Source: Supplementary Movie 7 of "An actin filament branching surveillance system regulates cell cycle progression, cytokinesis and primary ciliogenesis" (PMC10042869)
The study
The authors use siRNA to deplete OFD1, a protein of centrioles and centriolar satellites, in cultured human cells, and test what this does to the actin cytoskeleton, the cell cycle and cell division in normal and transformed cells.

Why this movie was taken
It is the OFD1-depleted condition, paired with a control siRNA movie (Supplementary Movie 6). The cells are hTERT-RPE1 cells stably transformed with SV40 T antigen (RPE1/TAg), transfected with siRNA targeting OFD1. It is a single panel of label-free phase-contrast time-lapse in grey. The last frame is instead a fluorescence image, which appears to be the nuclei labelled with Hoechst (the paper says Hoechst was used; the frame itself carries no channel label). Images were taken every 10 min with a 10x phase objective; the printed clock runs from 0 to 1660 min over 167 frames. No scale bar is seen in the frames supplied.

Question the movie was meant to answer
How do transformed cells given OFD1 siRNA behave over about 28 h, and what happens to cells that attempt to divide?

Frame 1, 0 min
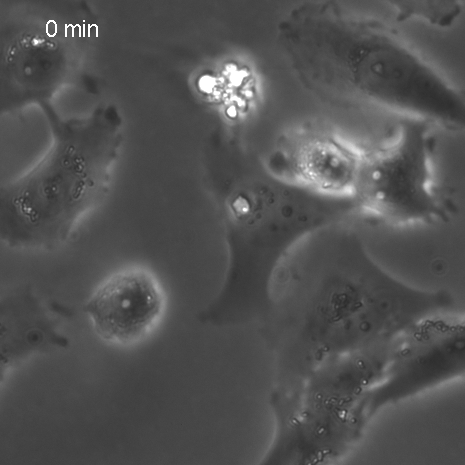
These are RPE1 cells whose SV40 T antigen binds and disables p53 and RB, so they can keep cycling through stresses that would arrest normal RPE1 cells. In an ordinary division, the cell loosens its adhesions and stiffens its actin cortex to round up. The spindle separates the chromosomes, an actomyosin ring pinches the cell in two, and the daughters re-spread. OFD1 sits at centrioles and centriolar satellites, close to the machinery that organises microtubules, and the study asks whether it also supports actin. The movie tests whether its loss disturbs shape, division or survival once the p53 and RB brakes are off.

At the start most cells are in interphase: they are sparse, flat and attached, with nucleoli and perinuclear granules, probably vesicles or lipid droplets. Concave edges stretched between anchored corners suggest contractile tension is still borne by adhesions. One isolated cell is rounded but keeps a distinct nucleolus-like body, so it is probably poorly spread or outside mid-mitosis, since nucleoli normally disassemble then. Two thick, touching cells could be recent daughters or just neighbours. A refractile cluster of blebs looks like a dying or dead cell, but one frame cannot tie that death to OFD1 loss or to failed division.

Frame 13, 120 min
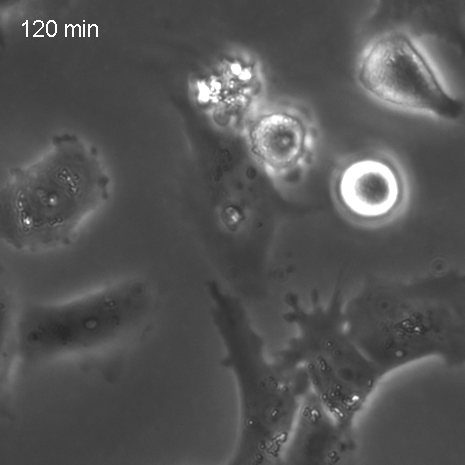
One of the two touching cells probably enters mitosis. Between about 40 and 80 min it pulls in its anchored corners and becomes a smooth, strongly refractile sphere. That fits adhesion release and a stiffening actomyosin cortex, with nucleoli no longer discernible, although its chromosomes cannot be resolved. It is still round and undivided at 120 min, after roughly 40 min as a sphere, too short to call a delay. If this is mitosis, the pair were probably neighbours rather than recent daughters.

Its partner also rounds, but keeps a nucleolus-like body and is putting out a thin skirt by 120 min, so this looks like transient contraction or weak adhesion. A spindle-shaped neighbour abruptly contracts into a teardrop between 100 and 120 min; this could be early mitotic rounding or rear retraction.

The isolated rounded cell flattens into an elongated shape without dividing, supporting the earlier non-mitotic reading. So OFD1 siRNA has not abolished spreading or rounding here, but without the control these changes cannot be attributed to it.

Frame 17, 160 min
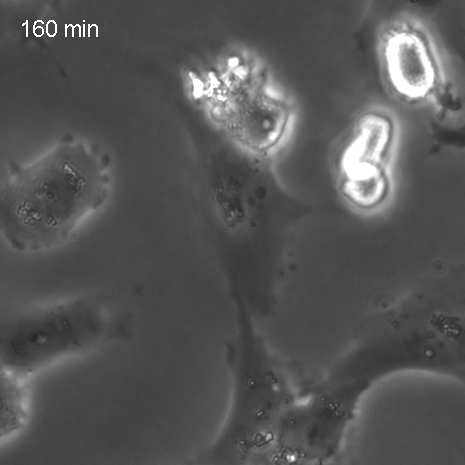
The sphere leaves its rounded state and probably starts cytokinesis, but irregularly. It stays smooth and round through 140 min, narrows at 150 min, and by 160 min has a deep constriction between a long, bent lobe and a smaller round one. So abrupt a change fits anaphase followed by actomyosin furrowing. The narrowing could be the cell elongating end-on toward the viewer, in which case tilted, overlapping daughters might exaggerate the inequality. Poorly balanced cortical tension, pushing out one pole, or early death blebbing could look similar. It was round for roughly 70 min, about twice the 30-40 min that dividing cells spend rounded in the paired control siRNA movie, but one cell cannot establish a delay.

The teardrop cell steadily detaches, becoming a strongly refractile oval and leaving fragments of its tail on the substrate. This favours mitotic rounding over simple rear retraction, though chromosomes remain unresolved. The former partner keeps its nucleolus-like body and spreads against the debris, supporting the non-mitotic reading.

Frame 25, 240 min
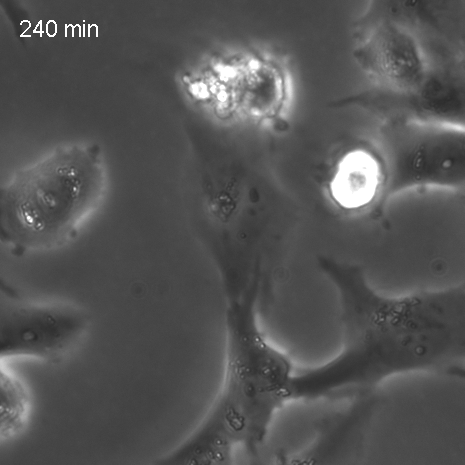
The first dividing cell probably fails cytokinesis, while its neighbour completes it. By 170 min the first cell has three lobes: two refractile ones and a smaller, thinner one, so the long bent lobe at 160 min may have been two overlapping parts rather than one unequal daughter. This fits a multipolar spindle placing several furrows, though neither spindle nor chromosomes can be seen. The third lobe thins and is no longer distinct by 210 min. The remaining two then press together, and by 240 min only one compact, intensely refractile body is visible. Furrow regression would explain this and leave a polyploid cell, but daughters stacked on each other, or shrinkage before death, could look similar.

The former teardrop cell splits by 170 min, its daughters blebbing as cortical tension eases. One spreads first, and by 230 min both appear flat, confirming that it was mitotic. OFD1 siRNA therefore does not prevent every division here, although knockdown may vary between cells.

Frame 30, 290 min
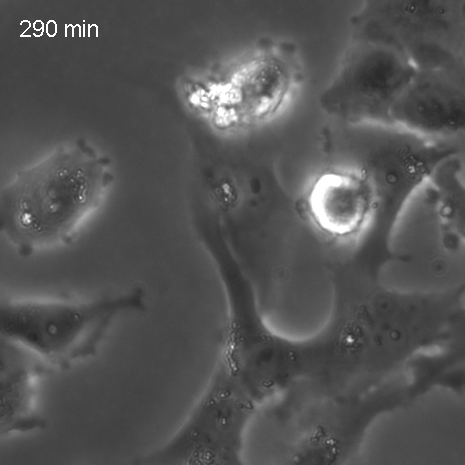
The cell from the failed division probably now survives as one body and starts to re-spread. The compact mass becomes an almost perfect sphere by 250 min and stays smooth through 270 min. From 280 min it loses refractility on one side, where it is probably flattening, and a thin irregular rim lies around it by 290 min. A single smooth outline with no visible cleft favours furrow regression over two stacked daughters, and renewed spreading argues against shrinkage before death. This would fit mitotic exit, with cortical tension relaxing and adhesions re-forming. If so, the cell would be polyploid, but its nuclei cannot be resolved, so hidden daughters remain possible.

Neighbouring interphase cells keep remodelling actin: the one beside the sphere pushes a broad, ragged lamella toward the cell below and appears to reach it by 290 min, while a cell at the opposite edge of the field extends a long process. Protrusion and adhesion therefore persist under OFD1 siRNA.

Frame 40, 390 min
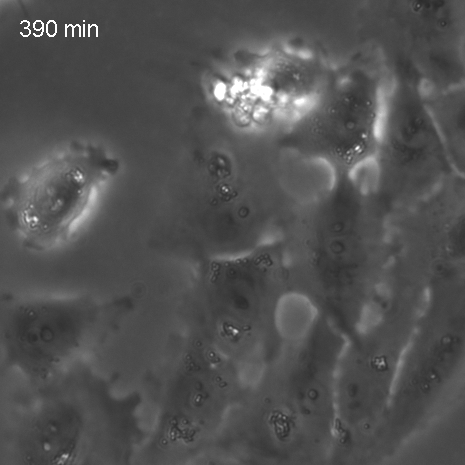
The cell from the failed division survives and returns to interphase as what looks like one body. It collapses from sphere to thick, polarised spindle between 290 and 310 min, then flattens and elongates among its neighbours. Such rapid re-spreading fits falling cortical tension as adhesions and actin protrusions re-form after mitotic exit. No second daughter separates as it flattens, which strengthens furrow regression over two stacked daughters. Two nucleolus-like bodies have reappeared in it by 310 min, fitting nuclear reassembly. By 390 min each seems to sit in its own faint oval with a line between them, an early hint of two nuclei, although a lobed nucleus or a fold could look alike and ploidy cannot be read.

The granule-rich neighbour slides past it toward the cell beside the debris, which extends and withdraws short processes before the two meet. Elsewhere, cells near the lower edge flatten and push ragged lamellae into open substrate, narrowing the gaps. Migration and protrusion thus continue under OFD1 siRNA, and this cell shows no immediate death after its abnormal division; T antigen's block on p53 could help, but its later fate is open.

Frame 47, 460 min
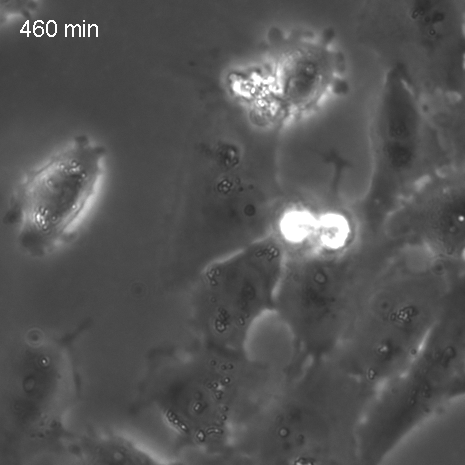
The granule-rich neighbour now enters mitosis and furrows into two, far more regularly than the first cell. It is still flat, with concave edges pulled between its anchors, at 390 min, yet is nearly spherical by 400 min, fitting rapid adhesion release and a cortex contracting evenly under actomyosin tension. It remains a sphere through 420 min, and by 430 min one furrow separates two similar lobes, as expected from a bipolar spindle, though chromosomes are unresolved. This timing, well under the first cell's roughly 70 min, argues against a uniform mitotic delay, although knockdown may differ between cells.

The daughter pair turns by 450 min, perhaps tugged by uneven adhesions. A thin process then branches over the vacated substrate, probably from a daughter starting to re-spread, although both bodies remain rounded. Material still joins them at 460 min, so abscission, and even lasting separation, is unproven.

The cell from the failed division apparently stays flat below them, and the cell beside the debris keeps ruffling.

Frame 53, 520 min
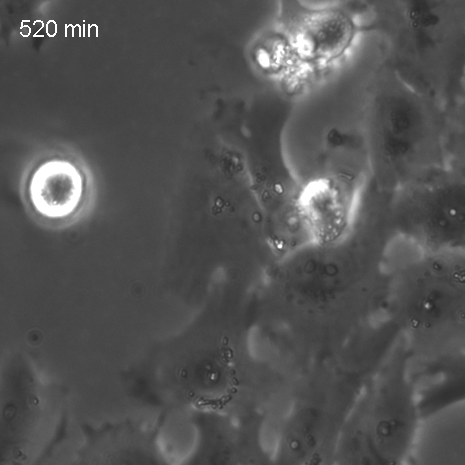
The granule-rich cell's two lobes press together and it starts to re-spread, which could mean furrow regression or two daughters overlapping. The lobes persist through 480 min while turning, then look like one smooth oval by 490 min. Their cleft had been visible for about 50 min, so ingression was not the obvious problem; a weakly anchored actomyosin ring or a bridge blocked by chromatin could reopen before abscission, but daughters squeezed side by side would also lose their visible cleft. From 510 min the body broadens, and by 520 min it is thinning, granular and re-spreading behind one outline. Its nuclei are unresolved, and a flat, granule-bearing neighbour has moved up against it, so the outline alone cannot count the cells. The branched process withdraws by about 490 min, so it was not sustained re-spreading.

The isolated, spindle-shaped cell pulls in its ends from 480 min and becomes a sphere by 500 min, probably entering mitosis. It has not furrowed by 520 min, which is no evidence of delay. The cell beside the debris migrates away with the debris still attached.

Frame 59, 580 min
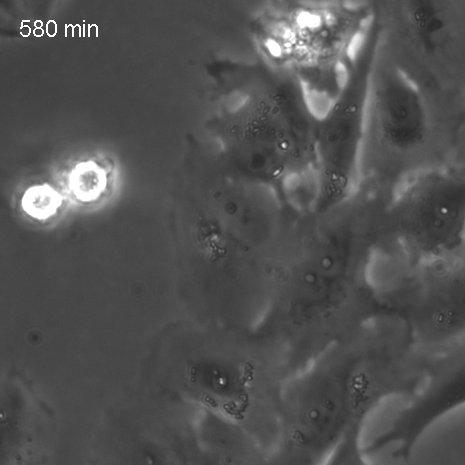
The isolated sphere begins an orderly, bipolar furrowing, probably after only about 30 min as a sphere. By 530 min it has elongated, with blebs mostly at its ends, as expected when anaphase spindle signals relax the polar cortex while myosin gathers at the equator. Two similar lobes appear by 540 min and draw apart by 560 min; blebbing subsides by 570 min, probably as the cortex regains even tension. At 580 min both daughters are still round and almost touching, so OFD1 siRNA has not blocked furrowing here, but abscission is unproven and the outcome is open.

The granule-rich cell flattens fast, becoming thin by 540 min. By 550 min two nuclei with dark nucleoli lie in its two arms, which flank a V-shaped gap, while the flat, granule-bearing neighbour beside them has a third nucleus of its own. From 560 min a faint seam runs between the two arms. They are therefore probably two daughters that had been pressed together, which weakens furrow regression, although a folded binucleate cell is not excluded.

The cell from the first failed division stays flat, still showing two nucleolus-like bodies.

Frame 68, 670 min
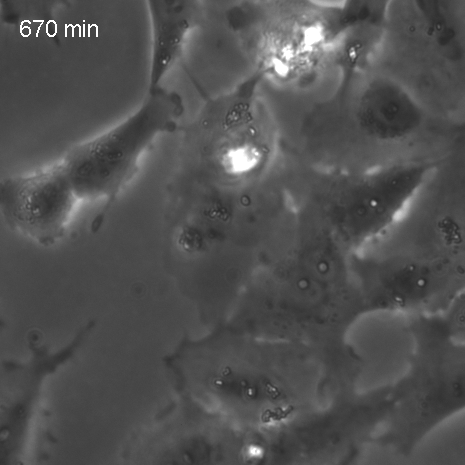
The isolated daughters leave mitosis together and re-establish adhesion. Still refractile at 600 min, they spread a thin skirt by 610 min and are flatter and granular by 620-640 min, a collapse fitting falling cortical tension and renewed actin protrusion. A seam between them becomes a partial cleft by 660 min, but abscission remains unresolved. One daughter then polarises along its line of contact with a neighbour's long, branched process, perhaps gaining traction there, and ends in a ruffle by 660 min.

The granule-rich cell's two daughters probably part. One becomes a narrow spindle and moves off along the far side of the debris, while the other joins the flat neighbour on the near side. A thin strand stretches across the gap at 620-630 min and is gone by 650 min, as expected of a drawn-out intercellular bridge, though a retraction fibre would look the same. With the neighbour counted separately, this division appears to succeed.

At 670 min an intensely refractile body covers the nuclear region of a granule-bearing cell that was flat at 660 min. The cell's granules keep their places and blurred rings surround the body, so debris floating over it is more likely than sudden mitosis or death.

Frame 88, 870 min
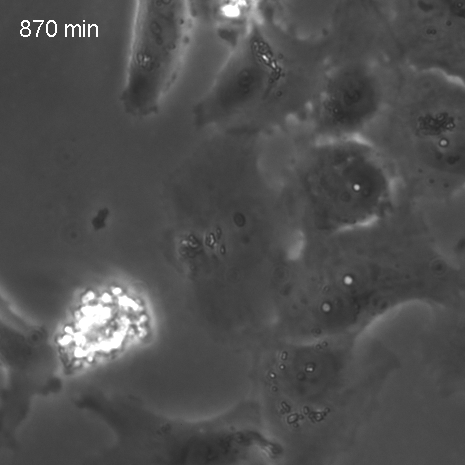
The isolated pair probably fails cytokinesis late. Until 690 min a bright cleft separates the two daughters; at 700 min it has opened into a broad neck, and by 710-720 min they share one smooth outline. Two nuclei, each with its own nucleolus, then lie side by side between granules at both ends, and they travel together until the cell leaves the field by about 910 min, having torn off a tail tip whose adhesion outlasted the pull. This comes about 160 min after the lobes appeared, fitting a bridge that reopened instead of being cut. In other transformed cells, failure of the abscission checkpoint leaves binucleate cells (PMC5192180), but no chromatin bridge can be seen here. Two tightly aligned cells are a less likely reading.

Another cell seems to collapse by 870 min into a large, refractile body covered in blebs, probably dying by apoptosis. It appears to be the one spreading in from the field edge, which still pushed out a ragged front at 830 min. At 820-850 min it held two round outlines, each with a nucleolus, so it too may have been binucleate, unless two cells overlapped. In other cells, caspase-cut ROCK1 drives such forceful contraction and blebbing (PMC8087448). A violently blebbing mitosis remains possible, and the cell's earlier history lies off-field.

The granule-bearing cell covered by the bright body at 670 min shows an intact nucleus by 680 min, so that was neither mitosis nor death.

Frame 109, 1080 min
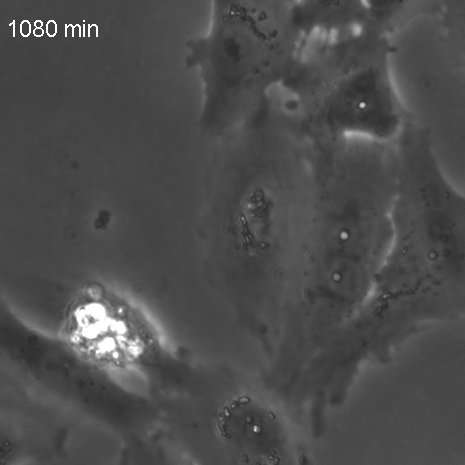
The blebbing cell is now almost certainly dead, which makes a violently blebbing mitosis unlikely: over 210 min it neither furrows nor re-spreads. Its blebs still rearrange up to 900 min, so its cortex was probably still contracting. By 940 min a pale, swollen blister bulges beside dense, refractile clumps, as expected when membrane lifts off a failing cortex or starts to leak (secondary necrosis). From 980 min the clumps hardly change, suggesting that active contraction has stopped.

A living cell then pushes a process with ragged, forked tips out from beside or beneath the corpse, and by 1080 min its flat body runs along both sides. RPE cells can engulf debris, but this could simply be migration under it.

The cell with one bright inclusion thickens and pulls away from its neighbour by 980 min, leaving strands across the gap by 1040 min, then flattens again without dividing. Its neighbours send ragged lamellae into open substrate, so contractility, adhesion and protrusion persist under OFD1 siRNA. No new division is evident.

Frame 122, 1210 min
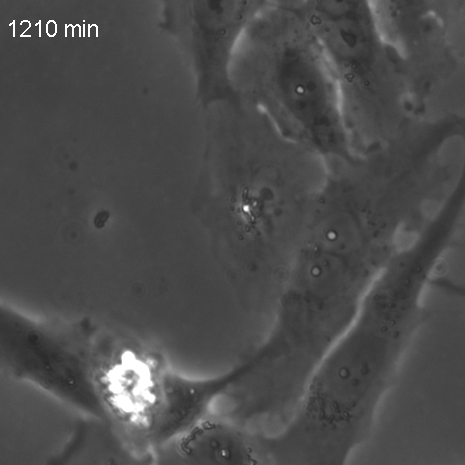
The living cells keep migrating while the corpse is displaced with them, probably because they adhere to it or have partly wrapped around it. Its refractile clumps barely rearrange at first, then shift from about 1140 min with the dark cell body alongside, and by 1210 min they form a tighter ring with the pale blister no longer distinct. This is probably passive dragging and compaction, as no living, re-spreading cell emerges from it. Engulfment remains possible, but phase contrast cannot show whether membrane encloses it.

The two-inclusion cell, in which the first failed divider's pair of nucleoli can be followed, now shows each nucleolus in its own rounded outline with a dark cleft between them. Two nuclei in one cell are therefore likely, as furrow regression would leave.

The one-inclusion cell loosens its taut, concave edges, fans out a ruffled lamella by 1140 min, then elongates, which suggests tension giving way to actin-driven protrusion. The granule-bearing cell beyond the two-inclusion cell travels along their shared border and stretches into a long spindle with a drawn-out tail. Polarised migration thus persists under OFD1 siRNA. No cell rounds up to divide, and no new death is evident.

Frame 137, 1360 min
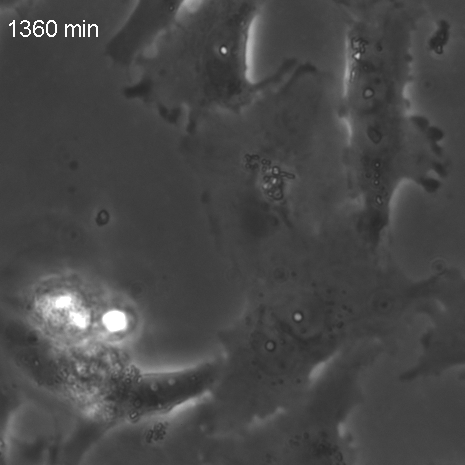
The corpse is probably breaking down into a loose remnant. Its refractile ring shrinks to a few bright clumps by 1260 min and a dull, granular mass by 1340 min, so the compaction I suggested earlier did not last. This fits secondary necrosis, with leaky membranes losing dense contents, or digestion after engulfment; phase contrast cannot separate them. At 1360 min two hazy, bright bodies lie beside the remnant. Appearing within 10 min and apparently above the focal plane, they are probably floating dead cells or fragments, although sudden detachment or rounding of a local cell is possible.

The living cell at the corpse pushes a thin, ragged lamella into open substrate by 1260-1280 min, then largely withdraws it by 1340 min. The one-inclusion cell pulls apart from its neighbour, which narrows and ruffles along its free side. From about 1230 min that neighbour shows two nuclei in a row, each with one nucleolus and with no border seen between them, so it is probably a second binucleate cell in view, although it entered from off-field. The long spindle releases its tail and moves on. Adhesions are thus still turning over and actin protruding under OFD1 siRNA, with no clear new division.

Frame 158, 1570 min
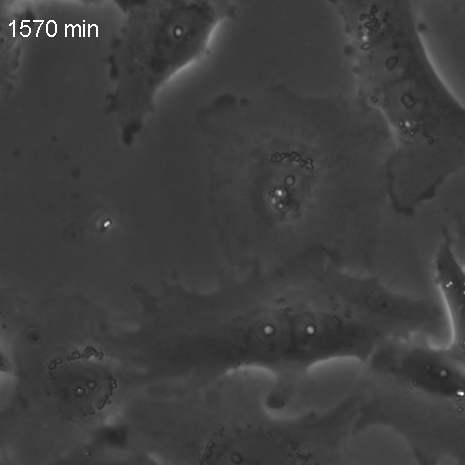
The living cells pull apart from the dead one, and none divides. The corpse slides off-field between 1400 and 1540 min, while the cell beside it flattens, its granules arranged in arcs around a nucleus with two nucleolus-like bodies. This cell therefore had not engulfed the whole corpse; another may have carried the remnant away. The two hazy bodies are gone by 1370 min, supporting floating material.

The two-inclusion cell, whose nucleolus pair leads back to the first failed division, contracts into a long spindle. By 1570 min its two nucleolus-like bodies lie side by side in separate oval areas with a seam between them. The same two outlines have persisted through spreading and contraction, so two nuclei are more likely than a passing fold, although two overlapping cells are hard to exclude; DNA staining could tell. The upper right cell with two such bodies raises the same question.

The central granule-bearing cell spreads into a thin disc with ruffled edges, so actin protrusion and adhesion persist late under OFD1 siRNA.

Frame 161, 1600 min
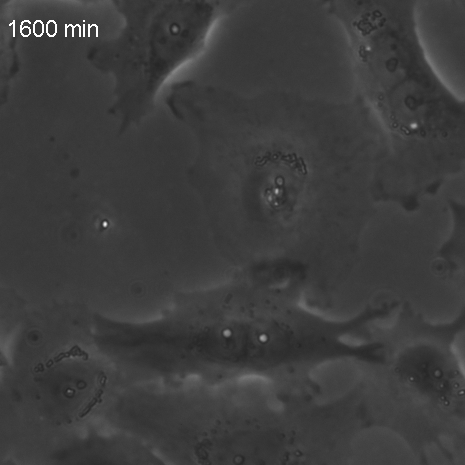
The two-inclusion cell changes front within half an hour, which suggests local contraction followed by renewed actin protrusion. By 1580 min its broad lamella toward the right-hand neighbour has pulled back to a narrow tip with a steep edge. By 1590 min that tip has grown out again as a fork, and at 1600 min two ragged arms reach the neighbour's margin. Meanwhile its two nucleolus-like bodies shift together toward the opposite end, now a tapered point between concave edges, so tension seems to be carried along the cell's length. Their shared movement, with the seam still between them, favours one binucleate cell over two overlapping cells, but a lobed nucleus remains possible.

The central granule-bearing cell advances its ruffled margin to the upper cell, which fans out a fresh lamella on its far side. Whether contact prompted this is a guess. No cell rounds up or dies, so protrusion and contractility persist under OFD1 siRNA.

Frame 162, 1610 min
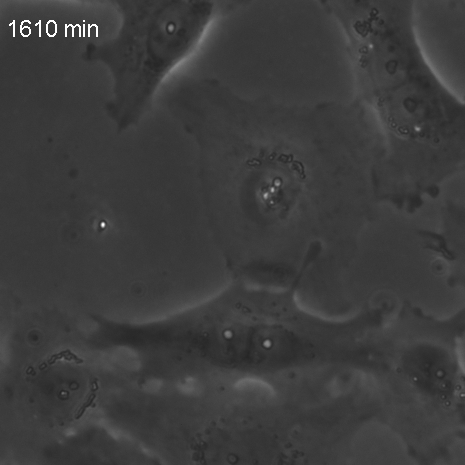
The two-inclusion cell consolidates its new front while testing another contact. Its two forked arms have merged into a continuous sheet against the right-hand neighbour, the bright gap between them closing within 10 min, as expected if branched actin spreads between two anchored spikes. At its upper margin a stalked process with a club-shaped tip now reaches over the edge of the central granule-bearing cell. It could be a fast protrusion, or an anchored tip exposed as a thin lamella withdrew; one interval cannot separate these. The dark band beside it is probably a ruffle where the two cells overlap.

The seam between its two nucleolus-like bodies stays visible through this reshaping, which keeps binucleation likely but not shown.

The upper cell partly withdraws its fresh lamella, leaving a concave edge between anchored points, so that advance was brief. No cell rounds up or dies.

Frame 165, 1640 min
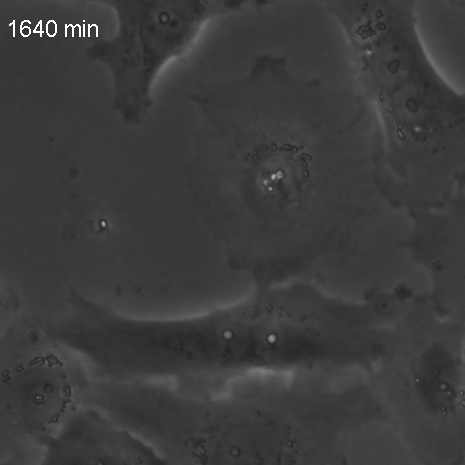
The two-inclusion cell is exchanging contacts on several sides, as expected when actin protrusion and adhesion turnover outpace steady movement. Its club-tipped process is lost within 10 min, and a thin lamella fills the concave edge beside it, so this margin was probably protruding rather than withdrawing. Along its lower border, small gaps merge into one lens-shaped opening by 1620 min, probably as contractile tension peels the cells apart. By 1640 min a thin flap has partly bridged this opening, from whichever of the two cells. The tapered left end broadens outward as the neighbour with granule arcs moves away.

The central granule-bearing cell reduces its contact with the two-inclusion cell to a narrow neck, while a lobed, ruffled front grows on its opposite side and its granules shift that way. This resembles contact inhibition of locomotion, though coincidence is possible.

The seam between the two inclusions persists, so binucleation remains likely but unproven. No cell rounds up or dies.

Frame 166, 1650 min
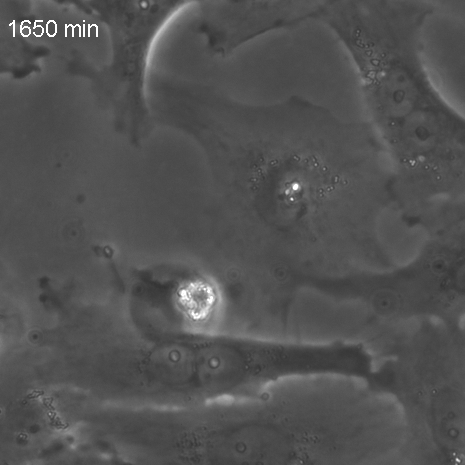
The two-inclusion cell keeps what look like two nuclei, now in sharper outline. Each nucleolus-like body sits inside its own oval, with the old seam where the ovals meet and no clear cell border continuing beyond them. This strengthens binucleation, as furrow regression would leave. Since its nucleolus pair leads back to the first failed divider, that cell has probably outlived its failed division by nearly a day. The upper right-hand cell also has two ovals with one nucleolus each.

The two-inclusion cell has narrowed toward the right into a thick arm with a small ragged tip, leaving a large gap below it, so contraction has probably peeled away a broad contact. The central cell and its neighbours have also changed outline considerably, more than in earlier 10 min steps, so more time may have passed than the clock states, perhaps with fixation for staining.

A blebbed, refractile body now lies above the two-inclusion cell, over formerly open substrate. It is probably a dead cell that drifted in, since the local living cells remain spread; whether it is the earlier corpse is unknown.

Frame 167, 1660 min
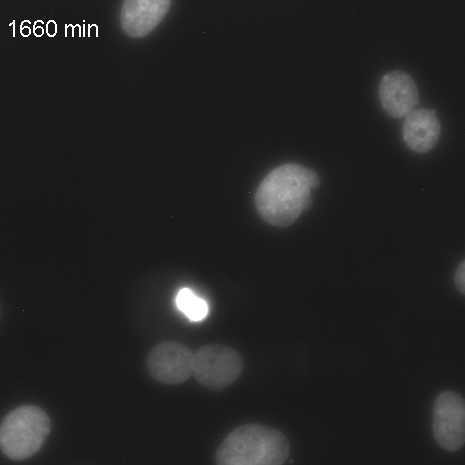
The two-inclusion cell has two nuclei. The DNA stain, apparently Hoechst, fills two touching ovals exactly where phase contrast outlined them, with dark holes at nucleoli, so the seam was two nuclear envelopes abutting. With no cell border seen between them, binucleation is now well supported, as expected if chromosomes separated, nuclei reassembled and the furrow regressed. Similar nuclei without visible micronuclei weaken my multipolar-spindle guess. Their dim signal may reflect chromatin spread over larger nuclei or focus, so ploidy cannot be judged.

The upper right cell also holds two nuclei; it entered from off-field, so its failed division was not seen. The central cell has one large nucleus with a side bud, perhaps from chromosome missegregation or simple deformation.

The blebbed body contains a compact, saturated, two-lobed DNA mass, fitting pyknosis in a dead cell; blebbing argues against late mitosis.

OFD1-siRNA-treated RPE1/TAg cells can therefore survive as binucleate cells. In the shorter control siRNA movie the four divisions that stay in view give separate daughters, which points to OFD1 loss, but few cells were followed in either.

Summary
RPE1/TAg cells divide by loosening adhesions, contracting their cortex into a sphere, furrowing and re-spreading; T antigen disables p53 and RB, which can let abnormal cells persist. Four cells attempted division, all by 580 min. The first rounded by 80 min, furrowed into three lobes by 170 min, merged into one body by 240-250 min and flattened with two nucleoli, later clearly two nuclei. A neighbour furrowed by 170 min, and its two daughters spread. A granule-rich cell furrowed by 430 min; its lobes pressed together, then two daughters with separate nuclei probably parted by 650 min. An isolated cell furrowed evenly by 540 min and its daughters re-spread, but their cleft closed at 700 min and both nuclei then travelled in one outline. No clear division followed. A cell showing two nuclear outlines seems to have died by blebbing from 870 min, while living cells kept migrating, ruffling and exchanging contacts. At 1660 min, DNA staining showed paired nuclei in two apparently single cells, one of them the first failed divider.

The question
Largely answered for these cells. OFD1-siRNA-treated cells remain motile, round up and start furrowing, but two of four attempts probably end as binucleate cells: one by early merging (160-250 min), one by late reopening (690-750 min). The first survives for nearly a day, and its nucleolus pair can be followed from 310 min to the two stained nuclei at 1660 min. The other binucleate cell leaves the field, so only phase contrast supports it. In the control siRNA movie the four divisions that stay in view separate, with a fifth unclear at the edge. That fits an effect of OFD1 loss, but the control lasts only 540 min, few cells were followed, and knockdown is not reported per cell. The one death observed cannot be tied to a division within view.

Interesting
The isolated cell spent a normal 30 min as a sphere and furrowed evenly, yet its daughters re-merged about 160 min later. Its failure thus lies probably in holding or cutting the bridge, not in ingression, whereas the first cell was round for about 70 min and furrowed irregularly. Weak actin at the bridge or trapped chromatin could explain the late failure; in other transformed cells, abscission-checkpoint failure gives binucleate cells (PMC5192180). I am unsure which applies. Imaging LifeAct, a midbody marker and H2B live, then staining OFD1 in the same cells, would test it.

No clear mitosis appears during the last 17-18 h, after four attempts in under 10 h. The cycle may slow or stop despite T antigen, but few cells, migration off-field or light damage could explain it; confidence is low. Wider-field FUCCI imaging with the control siRNA for the same time, plus EdU, would tell.

The central cell's large nucleus carries a side bud at 1660 min. The bud is clear, its cause is not: missegregated chromatin, a rupture or mechanical deformation. Lamin and centromere staining, with H2B imaging through the preceding division, could separate these.

